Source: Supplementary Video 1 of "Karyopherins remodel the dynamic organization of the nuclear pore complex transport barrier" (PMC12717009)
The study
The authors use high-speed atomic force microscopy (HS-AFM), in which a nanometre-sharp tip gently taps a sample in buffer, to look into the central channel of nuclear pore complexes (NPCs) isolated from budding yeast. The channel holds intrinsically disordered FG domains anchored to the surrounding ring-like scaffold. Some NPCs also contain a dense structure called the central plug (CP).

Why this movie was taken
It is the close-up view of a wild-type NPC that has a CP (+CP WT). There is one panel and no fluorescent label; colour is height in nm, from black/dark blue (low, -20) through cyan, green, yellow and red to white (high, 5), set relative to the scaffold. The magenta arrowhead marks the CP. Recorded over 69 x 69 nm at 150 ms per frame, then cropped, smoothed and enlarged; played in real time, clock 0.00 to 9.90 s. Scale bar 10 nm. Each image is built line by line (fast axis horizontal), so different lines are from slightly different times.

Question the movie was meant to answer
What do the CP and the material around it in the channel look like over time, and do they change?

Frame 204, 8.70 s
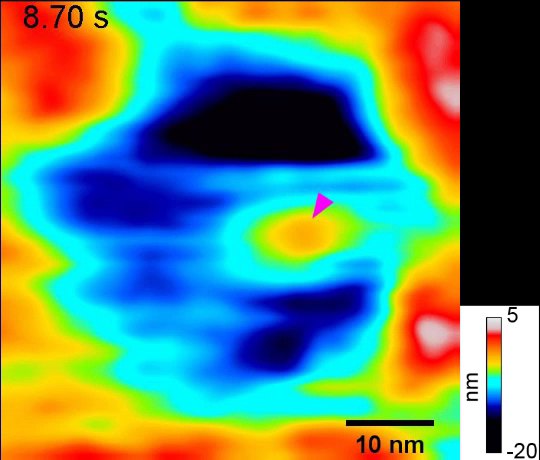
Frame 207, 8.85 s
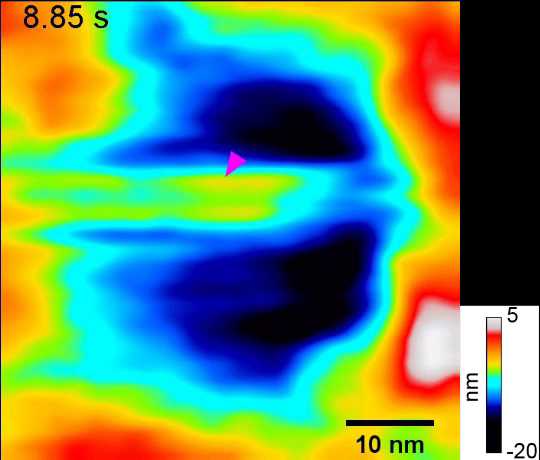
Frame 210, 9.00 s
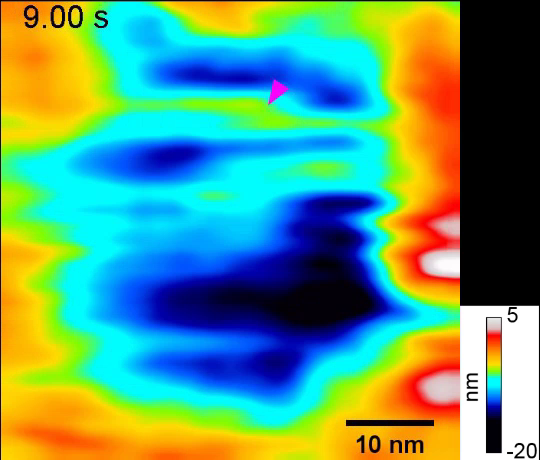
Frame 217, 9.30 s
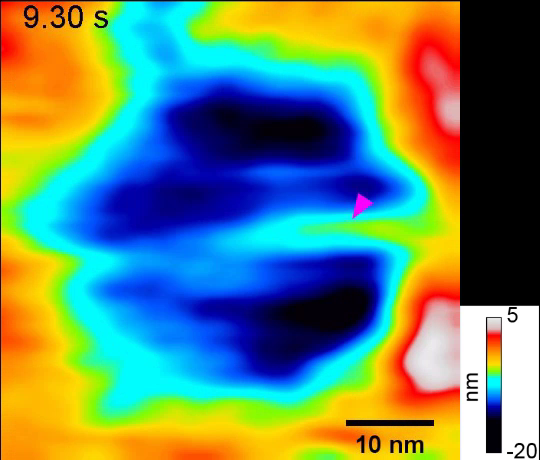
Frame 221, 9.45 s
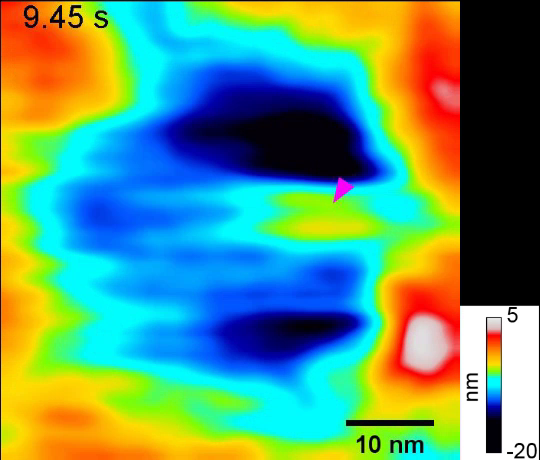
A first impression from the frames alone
The plug switches abruptly from staying at one site to wandering across the channel. Seen: for about 8.7 s the crest stays near one off-centre site, with one brief excursion around 4.35-4.50 s. From 8.85 s the marked crest is at a different place in nearly every scan (far-wall side, upper flank, far wall, nearest wall, far wall, back). It ends about 5 nm from the old site. Inference: this looks more like loss of a specific attachment than gradual diffusion, as if a tether or multivalent contact held the plug until it let go. It could be the first step of plug release, or loss of the original plug with other FG features then marked. Identity through 9.00-9.60 s is uncertain.

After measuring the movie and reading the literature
Nuclear pore's central plug abruptly leaves its resting place
In one wild-type yeast nuclear pore, the lump of material in the channel stays near one off-centre spot for about 8.7 seconds and then is suddenly away from it in most of the last eight scans, but whether it broke free, was moved by the scanning tip, or simply shifted as such plugs are known to do cannot be told from this one movie.

What cannot be tested comes first. There is one wild-type movie with a plug, eight scans after the event, no change of tapping force and no raw trace data. The cause of the event and the identity of the later lumps are therefore open.

The central plug of a yeast nuclear pore is thought to be a loose cluster of transport factors held by disordered FG domains. I decoded heights from the colours, removed the arrowhead and tracked the highest point in the channel. Until 8.85 s its crest sits a median 1.6 nm from one off-centre site, straying past 6 nm in 3 of 59 scans; afterwards it strays in 6 of 8. The site drops about 8 nm between two scans. A change point in site contrast falls at 8.85 s when scans are shuffled in blocks (p = 0.0045), and still does when small shifts are forgiven (p = 0.003). The departure is real and abrupt.

Several measurements limit it. With small shifts forgiven, a lump of normal contrast is back near the site in 3 of 8 late scans, so the site is vacated in 5 of 8. Three of 8 late crests are ridges joined to the left wall along the scan line, against 1 of 59 earlier. A larger tracking mask moves the change point in distance to 7.95 s. The crest in the last two scans is lower than usual. One object wandering across the channel is not established.

The surroundings change as well. The wall lobe beside the site rises from 7.8 s, before the plug moves (p = 0.004), and two other wall patches rise by about 1 nm at 8.70 s. Images are flattened and zeroed on the scaffold, so part of this may be a height-reference effect, but that is too small to empty the site. I had suspected that the channel floor also changed early; the test does not support it (p = 0.61).

The two other +CP movies, from mutant pores, show no such switch: one plug dwells throughout and one roams throughout.

The source paper already says that the plug prefers a position yet explores the pore width, is labile and is confined by FG tethers. Its feedback controls cover pores without a plug only. What is left as new is the sharp timing of one departure. Tip-assisted displacement is my leading reading at about 40%, then ordinary mobility at 25%; loss of a specific hold is about 20%. Longer recordings of several wild-type pores at several forces would decide.

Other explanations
1. Ordinary mobility of a liquid-like plug (about 25%). For: 1.875 ms line scans in Fig. 1e show a preferred position with large excursions; 3 earlier excursions; return to near the site in 3 of 8 late scans; the Nsp1FGx2 plug roams all the time. Against: no earlier 8-scan mean comes close (+3.5 versus -0.7 nm).

2. The intact plug loses a multivalent hold and roams (about 20%). For: sharp change point; crest minus median stays 4.4-7.1 nm, against 2.4 in the -CP movie, although that movie's scale and colour table differ. Against: returns to the site in 3 of 8, ridge-like crests in 3 of 8, the wall changes first, identity is not continuous, no independent sign of a specific tether.

3. Instrument or processing effect, such as tip change, feedback or height reference (about 15%). For: three wall patches rise by 1-3 nm around or before the switch, and images are plane-flattened and zeroed on the scaffold, so a reference shift of about 1 nm is possible; streaks occur earlier at 1.35 and 8.10 s. Against: drift within 1 pixel, rim noise and mean wall steepness steady, 8 nm drop at the site.

4. Gradual broadening: not supported at the site. A slow precursor exists only in the wall lobe; the lower-channel precursor I had suspected is not significant before the switch (p = 0.61).

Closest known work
Nearest: PMC12717009 (source; opened in extracts). Same movie and object; plug mobility around a preferred position, lability and FG tethers are already stated. Left as new: only the timing and sharpness of one departure at 8.85 s, not found in the passages read.
PMC6238600 (opened by search terms): Xenopus NPC lumen features read as metastable FG-Nup arrangements; no single plug followed off a site.
PMC7496922 (opened by search terms): HS-AFM tip disrupts streptavidin-biotin on DNA origami; supports the tip rival, different system.
PMC12804285 (review, opened by search terms): mentions a destabilized central plug in cancer-cell NPCs; no dwell and departure of one plug found.
PMC5834454 (not opened, abstract only): Nsp1 in DNA origami rings.

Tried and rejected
- Wide-mask crest tracker picked rim pixels and failed on Video 4; replaced by fixed ellipses. The largest ellipse again catches wall (13/59 early outliers).
- Automatic colour-bar detection failed for Video 6; set by hand, so absolute heights in other movies are less certain.
- Raw crest distance gives 8.10 s in the original mask because one streak scan precedes the switch; contrast gives 8.85 s.
- Drift as cause: within 1 pixel.
- Lobe driving the site before the switch: r = -0.01.
- Lower-channel deepening as a precursor: withdrawn, p = 0.61 before the switch; its change point is the switch itself.
- 'Site empty in the whole late period': withdrawn, 3 of 8 scans have a lump within 3.4 nm.
- Streak burst: 0.25 to 0.5 single-row events per scan, 3 of the 4 late ones at 8.85 s; inconclusive.

